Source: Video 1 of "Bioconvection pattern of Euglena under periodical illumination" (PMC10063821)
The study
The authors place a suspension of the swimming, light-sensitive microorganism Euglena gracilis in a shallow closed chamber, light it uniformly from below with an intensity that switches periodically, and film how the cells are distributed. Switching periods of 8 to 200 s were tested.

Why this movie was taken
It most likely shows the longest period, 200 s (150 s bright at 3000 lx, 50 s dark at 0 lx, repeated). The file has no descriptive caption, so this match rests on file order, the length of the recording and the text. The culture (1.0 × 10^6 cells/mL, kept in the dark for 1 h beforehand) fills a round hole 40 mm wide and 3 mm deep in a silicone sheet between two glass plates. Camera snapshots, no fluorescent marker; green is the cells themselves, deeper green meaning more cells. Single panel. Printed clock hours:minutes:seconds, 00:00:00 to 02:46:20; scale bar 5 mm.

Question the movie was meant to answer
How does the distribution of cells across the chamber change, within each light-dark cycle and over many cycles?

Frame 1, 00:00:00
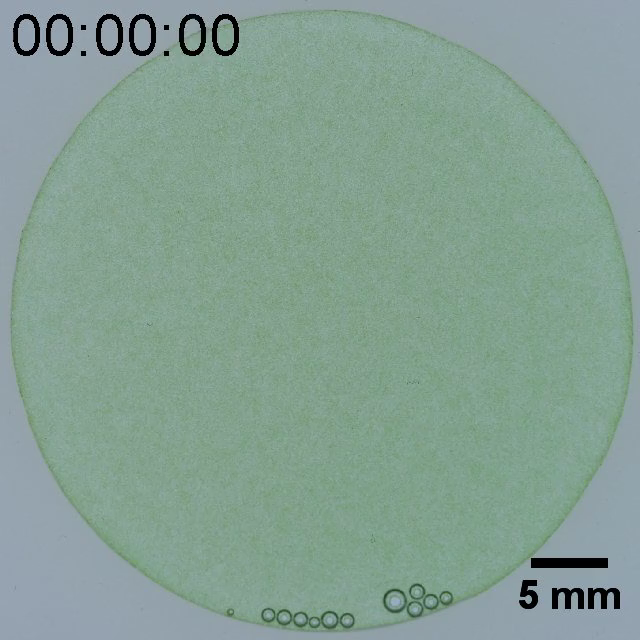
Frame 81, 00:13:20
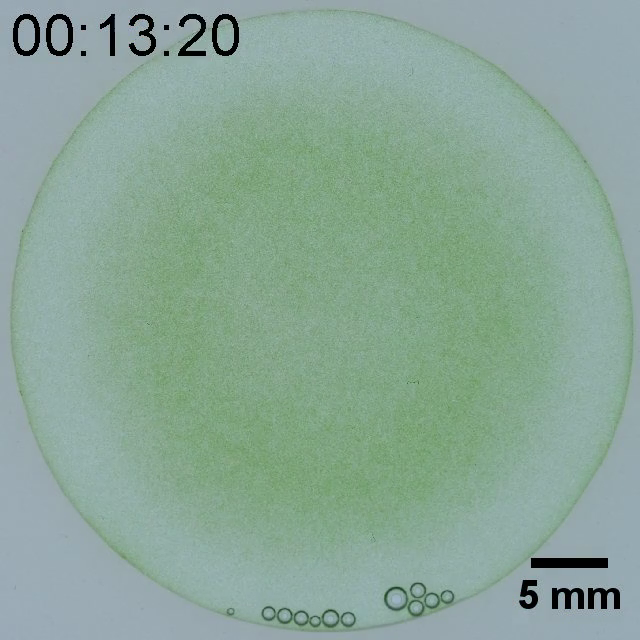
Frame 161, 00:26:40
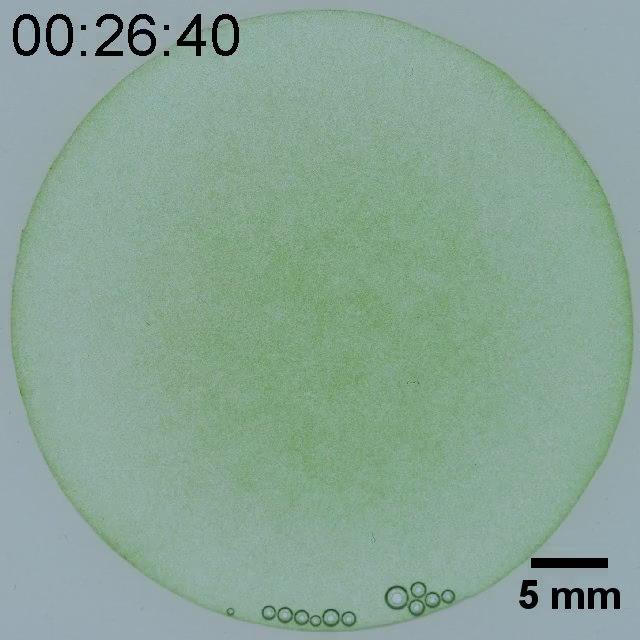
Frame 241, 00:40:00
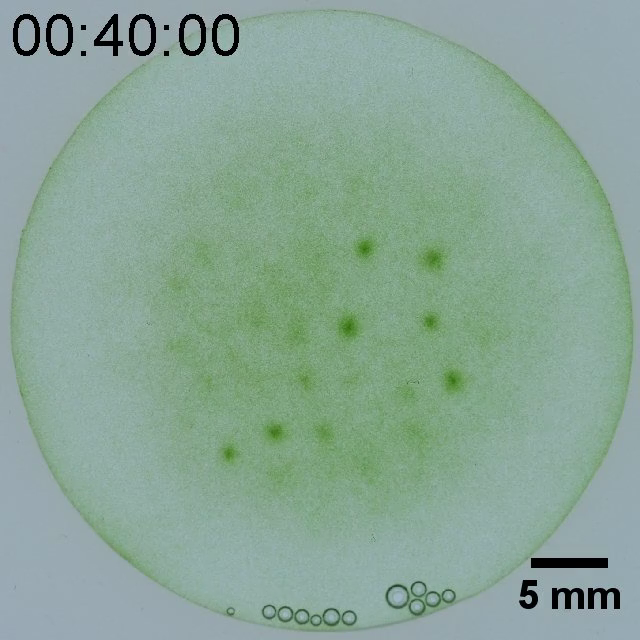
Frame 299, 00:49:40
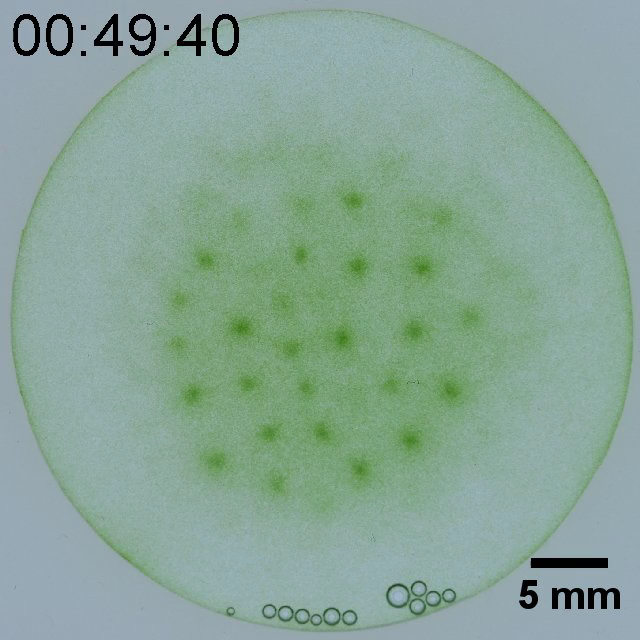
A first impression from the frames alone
Darkness releases extra plumes early in the run, and this burst fades as the array matures. Seen: plumes first appear in darkness (00:02:40) and multiply 20–40 s into darkness at 00:16:00, 00:22:40 and 00:29:20, when light supports few. At 00:42:40 the red-lit view still shows a dense set of spots, including many outside the array seen in light at 00:38:00. Late in the run (02:22:40) darkness shows only surviving cores. Inference: the strong light may hold cells in a layer that cannot overturn until it goes off, by a strong upward bias or by trapping cells in rotation. Once light itself drives plumes, little unplumed layer remains to release. The fading of this off-response would then report how much crowded layer is left unused.

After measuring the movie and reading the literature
Half-formed Euglena plumes keep growing in darkness
In one recording, when the light driving a half-formed Euglena convection pattern went off, faint plumes that in most cycles were already growing went on strengthening for about 30 seconds before dissolving, an effect that shrank once a strong pattern was established.

Euglena lit from below swim upward, form a heavy top layer, and sink in plumes. The source paper says that when light stops, the pattern disperses within 30 s. The first reader saw extra plumes in darkness early in this recording.

What could not be tested comes first. There is no side view, no run of the same culture kept lit through the switch, and no dark frame in the second movie. The cause is therefore inferred, from one culture.

The observation holds. Red light lowers contrast to 0.54 of white while preserving the pattern, in 9 of 9 image pairs, so it does not create spots. Between two successive red images, structure outside strong plumes grew in 9 of 9 cycles (0 and 4-11), and collapsed by 46-50 s where a third image exists. In cycles 4-9, 24-41 spots per cycle were newly detectable. Against this, it fell in 28 of 28 cycles 12-39, sampled later in darkness, and rose only slightly in 10 of 10 cycles 40-49. Strong plumes weakened meanwhile. The reader's late frame lay 41 s into darkness, the early ones 26-30 s; at matched delay the decline is still clear by cycles 11-16.

The interpretation is only partly supported. In 6 of 6 cycles 4-9 the dark pattern was already growing in light. Growth per 20 s was 1.5-1.7 fold in the last lit step and 1.7-2.2 fold across the switch; it was clearly faster across the switch in 5 of 9 cycles (4-12), equal in one and slower in three. In cycles 4-10, 22 new spots appeared per 40 s of light against 32 in the dark interval; cycles 1-3 and 11 went the other way. The first burst at 160 s matches natural onset in the second movie (120-160 s). The simplest reading is an overturn under way that outlasts its drive by about 30 s. A push from darkness remains possible, chiefly in cycle 0.

Fading fits a shrinking store of cells outside plumes, but that store was not measured.

Once (1 of 10 cycles followed), the dark pattern was succeeded by its complement: lit plumes grew in the gaps (correlation about -0.65).

The paper counts spots only before light-off and shows no growth in darkness. The nearest opened result is Chlamydomonas plumes appearing in dimmer light. The Euglena transient and its shrinkage were not found in print, within ten searches of open titles and abstracts.

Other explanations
(1) Light holds the layer and darkness releases it (about 22%). For: cycle 0 (switch step about 7 fold against about 4 fold for the preceding lit step), faster switch step in cycles 4-8, late outskirts. Against: no faster in cycles 9-12; patterns already growing in light in 6 of 6 cycles 4-9; in Video2, with only 5 s dark gaps, plumes begin by 120 s and are strong by 160 s, so cycle 0 falls at natural onset (different culture fill, so a loose control). Steepening growth near onset would look alike.
(2) Release from on-site rotation in strong light (about 5%). PMC5325543 shows the rotation under blue light; untested here, cells are not resolved.
(3) Red light reveals old spots (under 3%): red contrast is lower, and growth is seen red to red.
(4) Looser detection in red: excluded as the main cause in cycles 0 and 4-10, but it may explain much of the 2-6 late new spots (floor 0-3).
(5) Fading is only a sampling effect (about 5%): at 29-32 s the count already falls from 41 (cycle 7) to 5-11 (cycles 11-16). For cycles 17-39 phase and maturity cannot be separated.

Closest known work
Nearest, opened: PMC11789023, Chlamydomonas in red light without oxygen; bright light gives an inverse sedimentation profile without plumes, dimmer light gives plumes, explained by slower swimming lowering the critical Rayleigh number. Same: less light, more plumes. Left as new: Euglena with phototactic drive, a roughly 30 s transient that dissolves, and its shrinkage as the lit pattern fills. Source PMC10063821 (opened): reports only dispersal in darkness. PMC5325543 (opened): single Euglena rotate in strong blue light and swim straight when it ends; no plumes. PMC5199022 (opened): flux along light gradients; no switching of a convecting layer in the passages read. PMC13014229 (opened): light-driven Chlamydomonas rolls; no light-off burst in the passages read. PMC12806025: abstract only.

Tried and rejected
Red-light artefact: rejected. Unmatched early/late comparison: redone by delay. "Late darkness shows only surviving cores": true at 41 s; at 20-24 s a small rise remains. Sharp release at light-off as a general rule: rejected, as the switch step is not faster in cycles 9-12. Need for release in cycle 0: weakened by Video2. Low-threshold counts: rejected, noise alone gives over 200 spots. Dark pattern imprinting the next dark one: correlations about 0 for 117-137 and 137-157.

